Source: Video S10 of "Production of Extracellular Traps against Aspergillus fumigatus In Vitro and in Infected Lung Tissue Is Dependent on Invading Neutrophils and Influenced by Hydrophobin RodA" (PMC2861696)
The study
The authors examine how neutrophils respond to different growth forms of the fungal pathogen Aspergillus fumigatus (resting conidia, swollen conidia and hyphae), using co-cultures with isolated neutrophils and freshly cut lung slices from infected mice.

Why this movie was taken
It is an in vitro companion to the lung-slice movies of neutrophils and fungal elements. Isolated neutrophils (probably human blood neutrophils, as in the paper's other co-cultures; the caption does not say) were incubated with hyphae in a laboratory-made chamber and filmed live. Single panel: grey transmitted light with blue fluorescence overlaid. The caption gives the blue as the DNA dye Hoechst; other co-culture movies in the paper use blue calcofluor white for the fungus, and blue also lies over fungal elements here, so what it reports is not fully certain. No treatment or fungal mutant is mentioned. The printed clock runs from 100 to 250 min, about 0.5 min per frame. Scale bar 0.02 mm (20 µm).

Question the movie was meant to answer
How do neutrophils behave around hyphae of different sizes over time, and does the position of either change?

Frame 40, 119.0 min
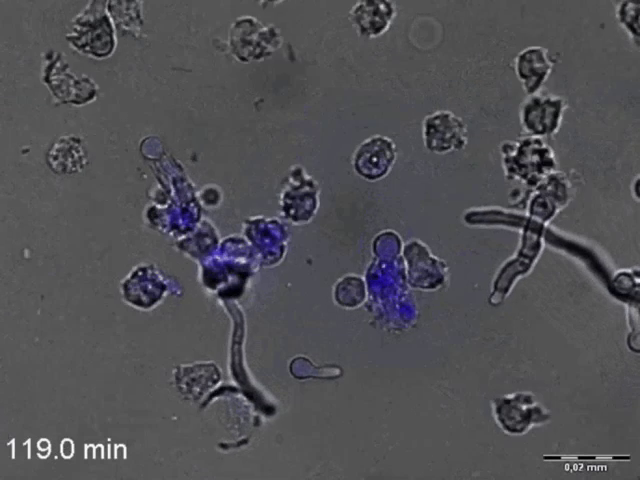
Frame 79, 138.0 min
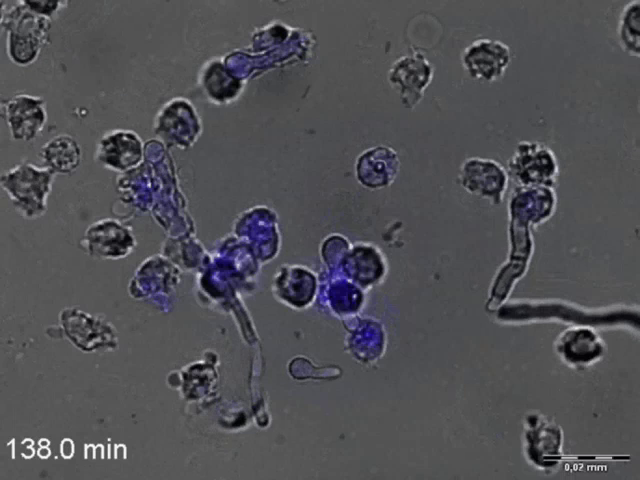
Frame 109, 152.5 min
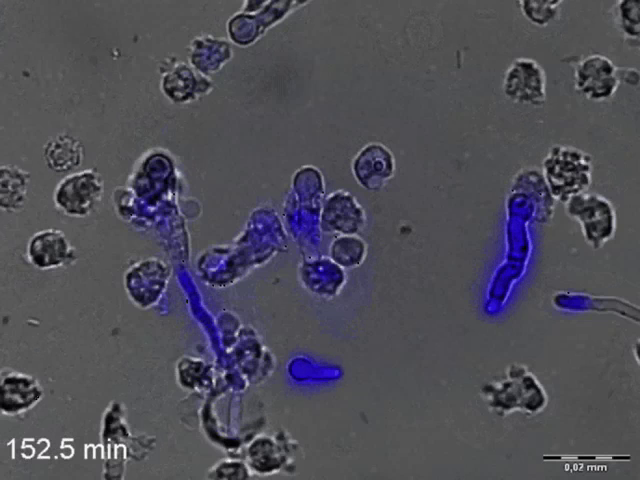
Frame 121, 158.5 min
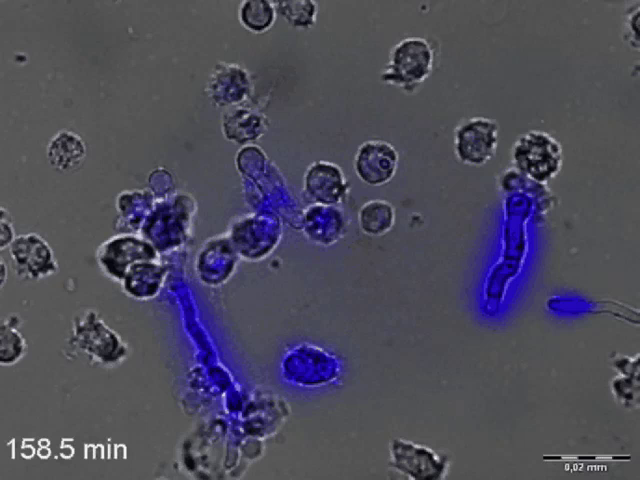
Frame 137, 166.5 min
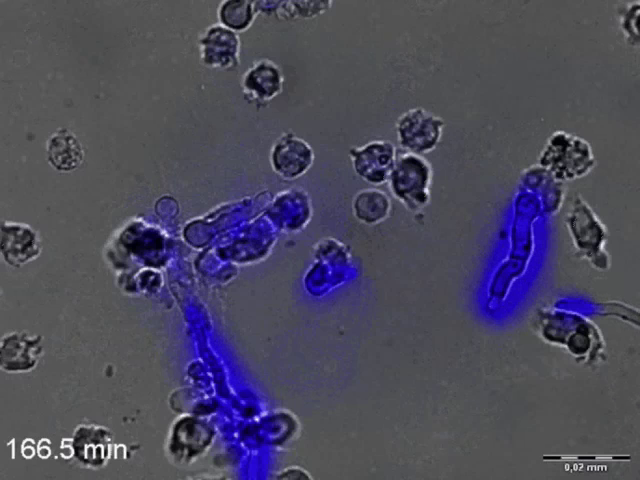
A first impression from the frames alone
Neutrophil traction gathers separate fungal elements into one cluster. Seen: the short element begins several tens of micrometres from the 70-µm hypha, moves toward it in stages, lies beside it by 166.5 min, keeps rotating there and is lost within a shared cell cluster by about 233 min. A second small element carried by a neutrophil pair ends at the same site. Existing notes describe the individual slides and turns; the net result is convergence. Inference: neutrophils following shared attractants could carry attached fungus to common foci, concentrating attack and perhaps limiting spread. It could also be chance, because only a few elements are present.

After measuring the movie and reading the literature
Cell-covered fungus piece joins a larger one
In one field, one small piece of fungus covered with white blood cells moved about 46 µm until it lay against a larger, cell-covered fungal thread, as the paper's own video legend says, but the other pieces did not gather there and chance could explain the meeting.

First, what is missing or went against the claim. A gathering effect needs many fields, a film with beads or without neutrophils, and blockade of the attractant; none exists here. A rough chance test, turning the measured path in all directions, ends within 10 µm of the hypha for 23% of directions, so accident is not excluded. Of 4 small elements followed, only 1 newly joined the large hypha, 1 was beside it already, and 2 ended farther away.

The one joining is real. A short germling covered by neutrophils starts 56 µm from the hypha, bulb to bulb, drifts out to 59 µm by frame 40, then closes to 7 µm by frame 145. The distance falls in 9 of 14 ten-frame intervals, rises in 2 and is flat in 3. The germling itself moves 46 µm net, and the hypha's bulb moves 17 µm too. The germling then rotates against the hypha and disappears into a single cell clump.

A bare germling in the same view stays in place, apart from a brief shift of about 1.3 µm, until a neutrophil engulfs it. This argues against stage drift and for movement by cells, though force was not measured. Once engulfed, that germling leaves the large hypha, from 21 to 67 µm, while nearing another hypha. The 'second small element' was the Y-shaped cluster's side arm from the beginning and ends slightly farther out. On the right, a germling and a long hypha meet, cross and part.

Guidance by a shared attractant is therefore untested. Undirected hauling followed by sticking fits equally well, and cells bridging to the side arm may pull the element in at the end (inference). Video S6 repeats carriage but not convergence: the piece leaves a hyphal network and moves into a neutrophil-rich area. S1 and S5 cannot test convergence.

The source paper already states the event: the Video S10 legend describes neutrophils transporting a small hyphal fragment to a larger, cell-covered hypha, and Figure 5D and Results report the like in lung. Figures 1, 3 and S1 add nothing on movement. What remains new is a measured path and counter-examples from one field, so interest is low.

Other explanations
(1) Undirected hauling followed by capture on contact: about 50%. For: 23% rotation result, 2 of 4 away, initial recession. Against: 9 of 14 intervals approach, and the largest steps (frames 101-131) point at the target (cosine 0.75-0.97). (2) Mechanical tethering through the cells that bridge the short element and the side arm, late in the path: about 40%, not exclusive. For: contact from about frame 109. Against: slow approach began after frame 40, before the bridge; force not measured. (3) Movement to a neutrophil-rich place rather than to fungus: plausible, about 35%, not exclusive; Video S6 fits it. (4) Stage drift or flow: under 3%, bare germling control. (5) Fungal growth: under 3% for the short element, whose bulb itself travels. (6) Misidentified element: unlikely for the short element; possible for the second small element, whose outline is clear only at some frames.

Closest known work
PMC2861696 (opened): same movie, event and reading. Left as new: only the measured path, the 2-of-4 count of elements ending farther away, and the untested attractant idea. PMC7184738 (opened, keyword passages): swarming on printed Candida clusters delays growth; concentrated attack is shared, joining of separate elements is not studied in what I read. PMC12256248 (opened, keyword hits only in the reference list): swarming against Candida hyphae; no carriage found by those words. PMC6746390 (search opening only): neutrophils pass conidia to macrophages in zebrafish; different outcome. The authors' cited 2-D phagocytosis paper (reference 4) was not found by search and not read.

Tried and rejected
First template tracks had wrong seeds and were discarded. In a check only the short element (to about frame 145) and bare germling (to 115) tracks are usable; others were lost and done by hand. A stationary cell failed as a second drift control (correlation about 0.3). Blue intensity of the engulfed germling was contaminated by saturated neighbours, so loss of its blue is by eye only and its fate is unknown. Rotation test against chance: 23% end near the hypha (27% pass near), which does not support guidance; it holds the hypha fixed and uses one path. My earlier words 'near-monotonic' and 'tracker slip' are withdrawn. The engulfed germling's distance to the long hypha falls from about 65 to 20 µm, which counts for approach to some fungus, though not to the shared cluster. Blue brightness was not interpreted.

